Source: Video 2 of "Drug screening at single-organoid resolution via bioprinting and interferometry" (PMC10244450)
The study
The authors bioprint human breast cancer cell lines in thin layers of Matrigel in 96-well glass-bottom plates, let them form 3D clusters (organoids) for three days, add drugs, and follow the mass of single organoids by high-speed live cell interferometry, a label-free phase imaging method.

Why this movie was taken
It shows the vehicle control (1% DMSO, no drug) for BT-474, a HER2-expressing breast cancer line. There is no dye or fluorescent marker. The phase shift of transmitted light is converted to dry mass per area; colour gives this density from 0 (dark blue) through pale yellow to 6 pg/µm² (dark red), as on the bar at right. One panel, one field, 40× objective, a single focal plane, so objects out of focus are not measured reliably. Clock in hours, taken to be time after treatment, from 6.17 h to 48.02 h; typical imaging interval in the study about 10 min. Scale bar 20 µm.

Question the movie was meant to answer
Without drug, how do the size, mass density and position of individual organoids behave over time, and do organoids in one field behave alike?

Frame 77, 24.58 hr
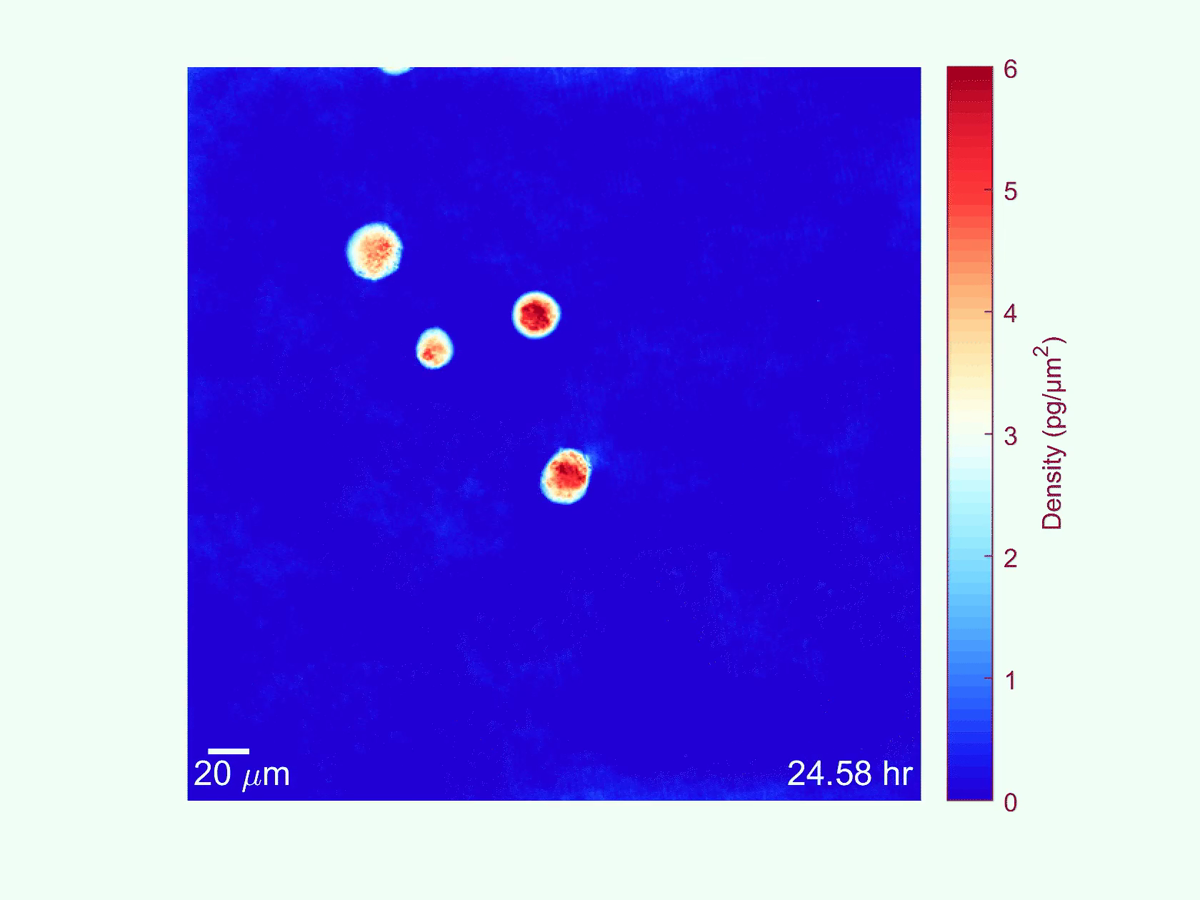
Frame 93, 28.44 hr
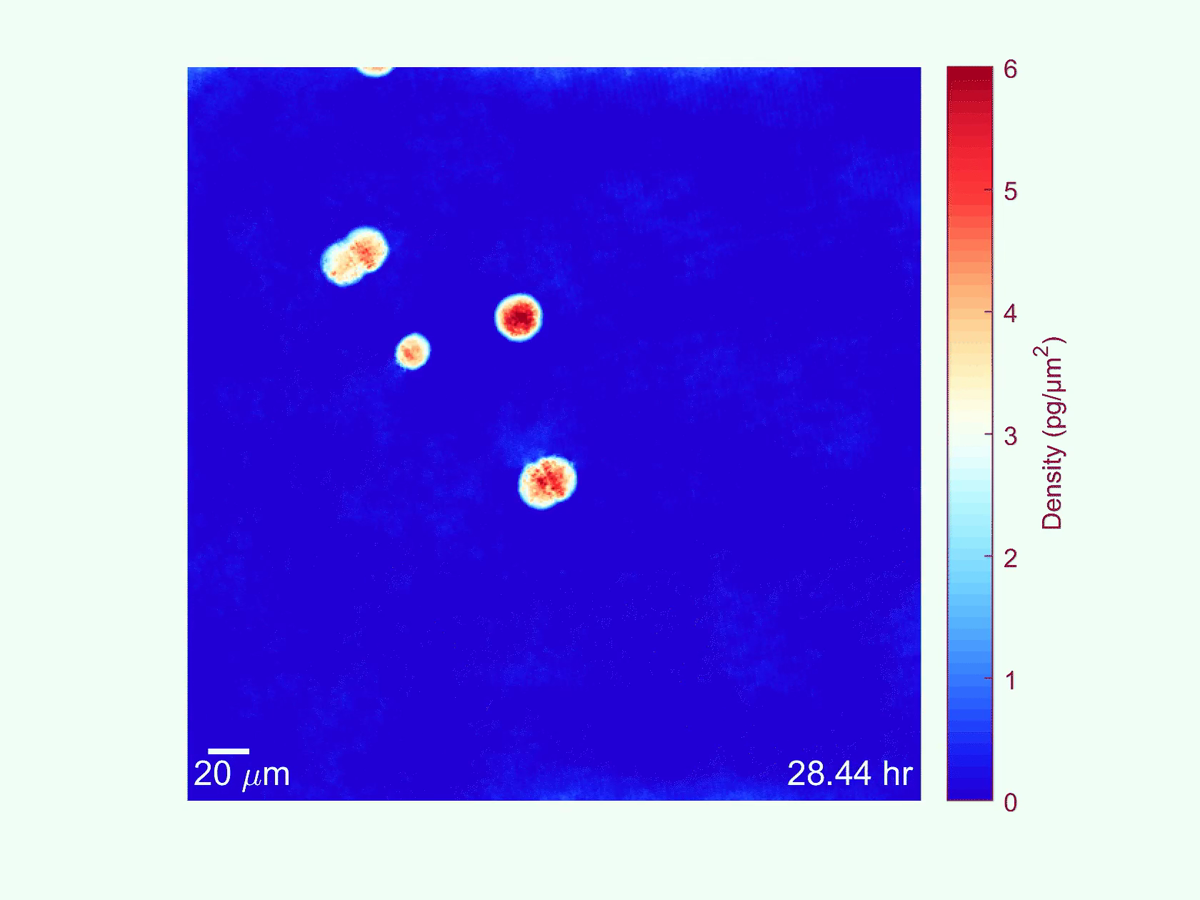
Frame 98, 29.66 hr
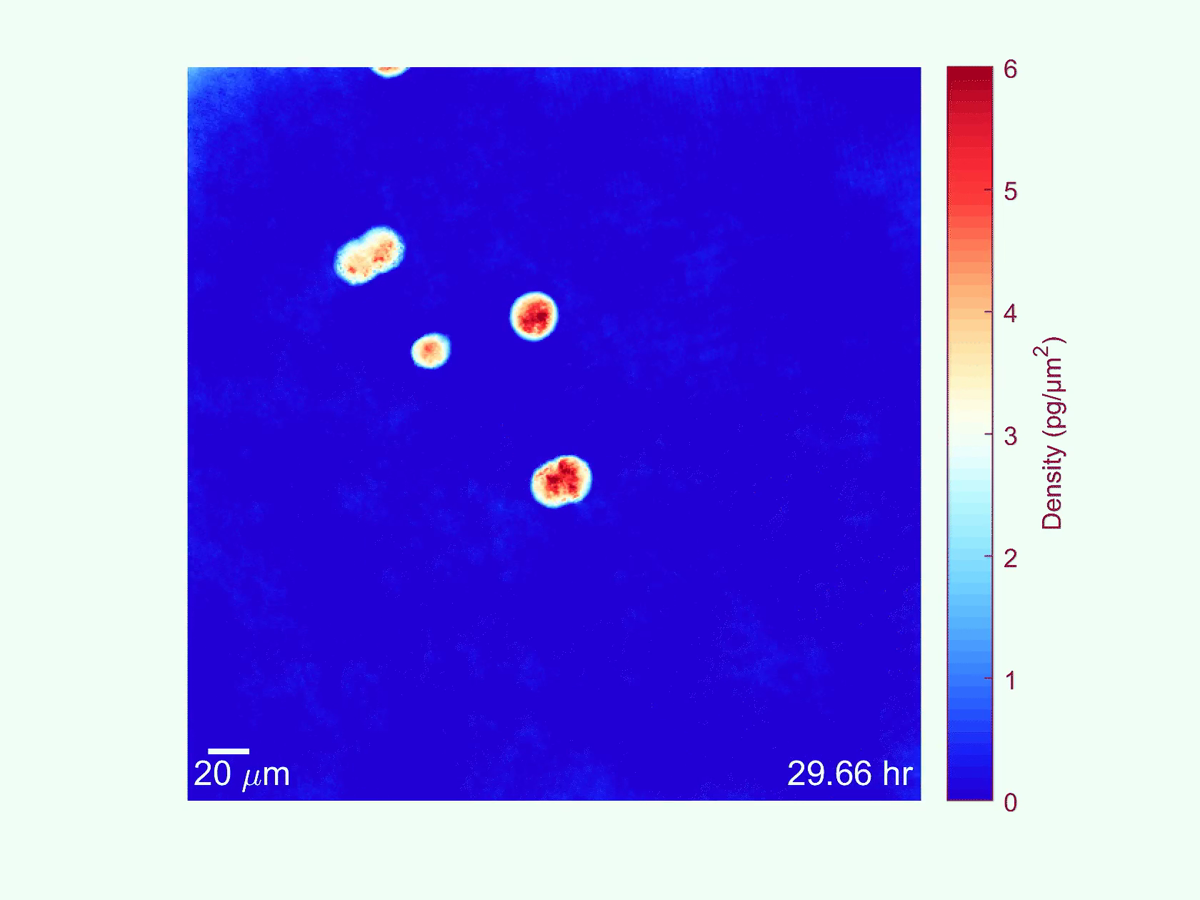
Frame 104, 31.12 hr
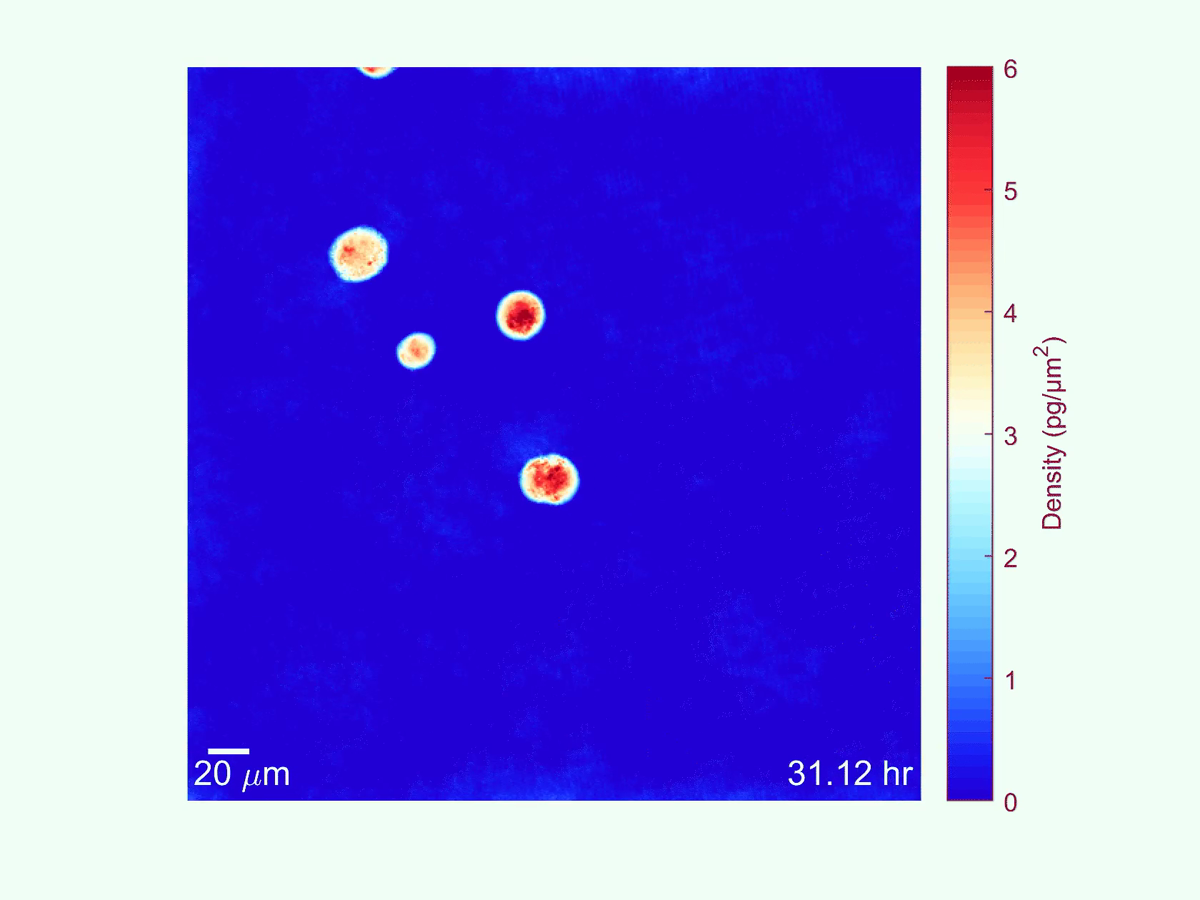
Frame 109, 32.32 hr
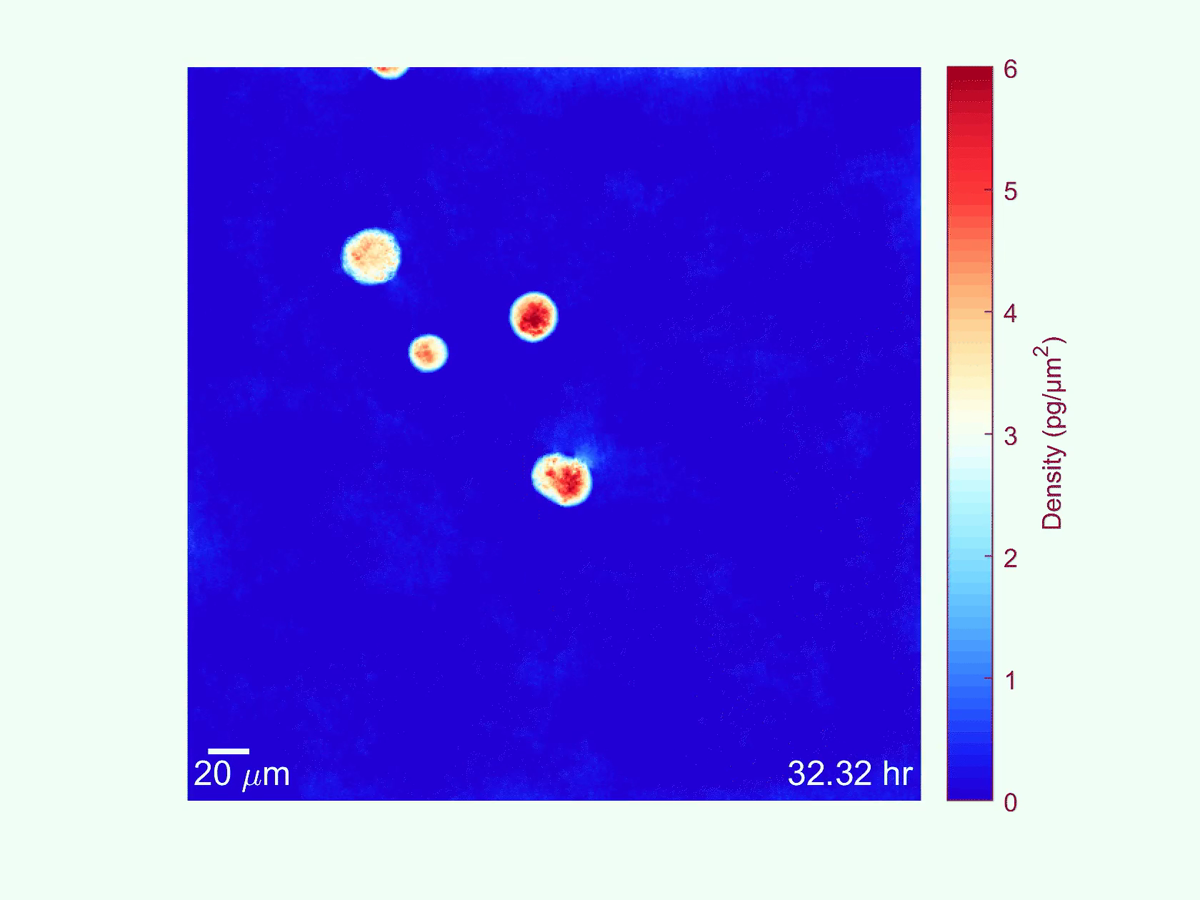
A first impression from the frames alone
A round body splits into two equal lobes within 15 minutes, the lobes loosen twice over 5 h, then round up abruptly into one sphere. Seen: an unfurrowed sphere at 25.06 h is two touching spheres at 25.30 h. The lobes flatten together by about 26 h, lengthen again with a deeper cleft until 29.66 h, and become a near-sphere by 30.40 h that persists to 48 h with no lasting cleft. Total mass hardly changes at the split. Established: daughters usually widen their contact steadily after cytokinesis, and both furrow regression and entosis are known in breast carcinoma cells, with entosis linked to mitosis in some epithelial lines. Inference: the loosening followed by a merger within about 45 min is not simple monotonic compaction. Daughter compaction, late furrow regression to a binucleate cell, and one daughter engulfing the other are all open. If common, binucleation or engulfment would make organoid mass a poor proxy for cell number in this assay.

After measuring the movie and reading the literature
Divided cancer cell pair re-rounds five hours later
In one of four tracked bodies, an untreated breast cancer body in gel splits into two equal halves in about 15 minutes, stays two-lobed for about five hours, then regains a smooth round outline within about 45 minutes, most likely because two daughter cells press tightly together.

The mechanism cannot be tested here: there is no nuclear or membrane label and no z-stack, and the one internal test for a membrane failed its own control. What follows is one event, in 1 of 4 fully visible BT-474 bodies tracked and 0 of 4 in the MCF-7 control, one of those spoilt by debris.

Body W has a round outline at 25.06 h (aspect ratio 1.02) and is two touching lobes at 25.30 h (1.88), with mass 2016 and 2014 pg. The lobes weigh 963 and 1045 pg. They flatten together by 26.0 h (1.36), lengthen to 1.63 by 29.66 h, and reach 1.11 by 30.39 h. From frame 110 on the ratio stays at or below 1.07. The first reader's timing holds, with two corrections: there is one slow, shallow loosening after the split, and the final shape is a round outline, not a proven sphere. Its radial profile is flatter than before the split. Splice and saturation do not explain the event; edge sharpness dipped slightly and recovered.

Division is the best reading of the split, since it is fast, even and mass-conserving. A pair already present is possible. The earlier loss of a dense zone is weak evidence, because internal contrast only returned to its earlier level.

Compaction of attached daughters is the simplest reading of the merger: the pair shortens on its own axis and widens from 22.4 to 26 µm while mass stays level. Neighbour P, which fell in area at constant width as it turned, speaks against simple tilt, although its measured mass also dropped. Rearrangement of a flattened pair stays open. Against routine compaction, both bodies in one Fig. 3e panel are still two-lobed at 72 h.

Late furrow regression and sister engulfment are not excluded. The midline dip vanished after the merger, but was almost absent in frames 83-86 too.

The paper does not discuss this in the text read. Fig. 3e shows 1 of 6 BT-474 bodies going round, two-lobed, round; Figs 4, S9 and S11 give no time course of shape. The nearest outside result opened is mitosis-driven entosis (PMC5505699), where the inner cell is seen directly. What is left as new is the timing in one body. Histone and membrane markers would decide.

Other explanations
Percentages are for the last step unless stated.
1. Late furrow regression to a binucleate cell, about 12%. FOR: round outline, no dip and no second cleft afterwards. AGAINST: about 5 h after ingression would be late (established knowledge). The neck re-widened to 20 µm by 25.8 h, which cannot tell re-contact from early regression. Not excluded.
2. One sister engulfs the other, about 6%. FOR: filmed in Cdc42-depleted 16HBE; mitotic entosis into neighbours occurs in MCF-7 (PMC5505699). AGAINST: lobes keep equal widths through the merger; no inner core or crescent obvious by eye; no later mass loss. Not excluded.
3. Rearrangement or tilt of a flattened pair, about 12%. FOR: flatter radial profile after the merger; a single projection. AGAINST: simple tilt should reduce area, raise density and keep width, as in P (area 531 to 461 µm², density 3.74 to 4.19 by frames 66-68); W widens 22.4 to 26 µm while area falls only 621 to 592 µm² and density rises 3.10 to 3.38. P is an imperfect control: its measured mass also dropped to 1604 pg in frames 69-71, so part of its change is optical.
4. The split is a pre-existing doublet loosening, about 12% (rival to division). FOR: 3 days of culture, crescent pattern, authors' estimate of 4-7 cells per cluster. AGAINST: one-interval split into near-equal round lobes.
5. Focus, splice or display artefact as the whole cause, under 3%.

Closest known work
Nearest: PMC10244450 (source, opened). Same cells, method and round/two-lobed/round stills in Fig. 3e. Left as new: only the timing in one body (split in one interval, slow loosening, merger in about 45 min with level mass).
PMC5505699 (opened by passages): mitosis-driven entosis; sisters engulf each other in Cdc42-depleted 16HBE; constitutive mitotic entosis in MCF-7, 2D and 3D. Same: merger after division. Differs: inner cell seen directly, mostly neighbour hosts, no BT-474 in the passages read.
PMC11609601 (opened by passages): MDCK doublets in Matrigel reorganise polarity after first division. Differs: fixed kidney cells, no outline kinetics in the passages read.
PMC7477226 (opened by passages): holographic imaging in Matrigel; clump growth and invasion, no re-rounding in the passages read.
PMC6021368 (opened by passages): binucleation after failed cytokinesis; no regression timing in the passages read.
PMC4822036 (not opened; abstract): Rab35 couples first division to polarity in MDCK cysts.

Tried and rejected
Midline dip as a membrane test: failed its own control (frames 83-86). Loss of the dense zone as proof of mitotic entry: weakened, because the same SD occurs in frames 60-68. In-plane rotation: axis angle unchanged. Simple tilt: disfavoured by width growth, though a flattened pair is not excluded. Unequal swallowing: lobe widths stay equal. P as a second case of compaction: withdrawn, as it was largely turning. Second event in MCF-7: not found, 0 of 4 bodies. Splice: rejected.
Side note from one event: if this is a division, each daughter weighs about 1 ng, not the 200-300 pg per cell assumed by the authors. This is not established.

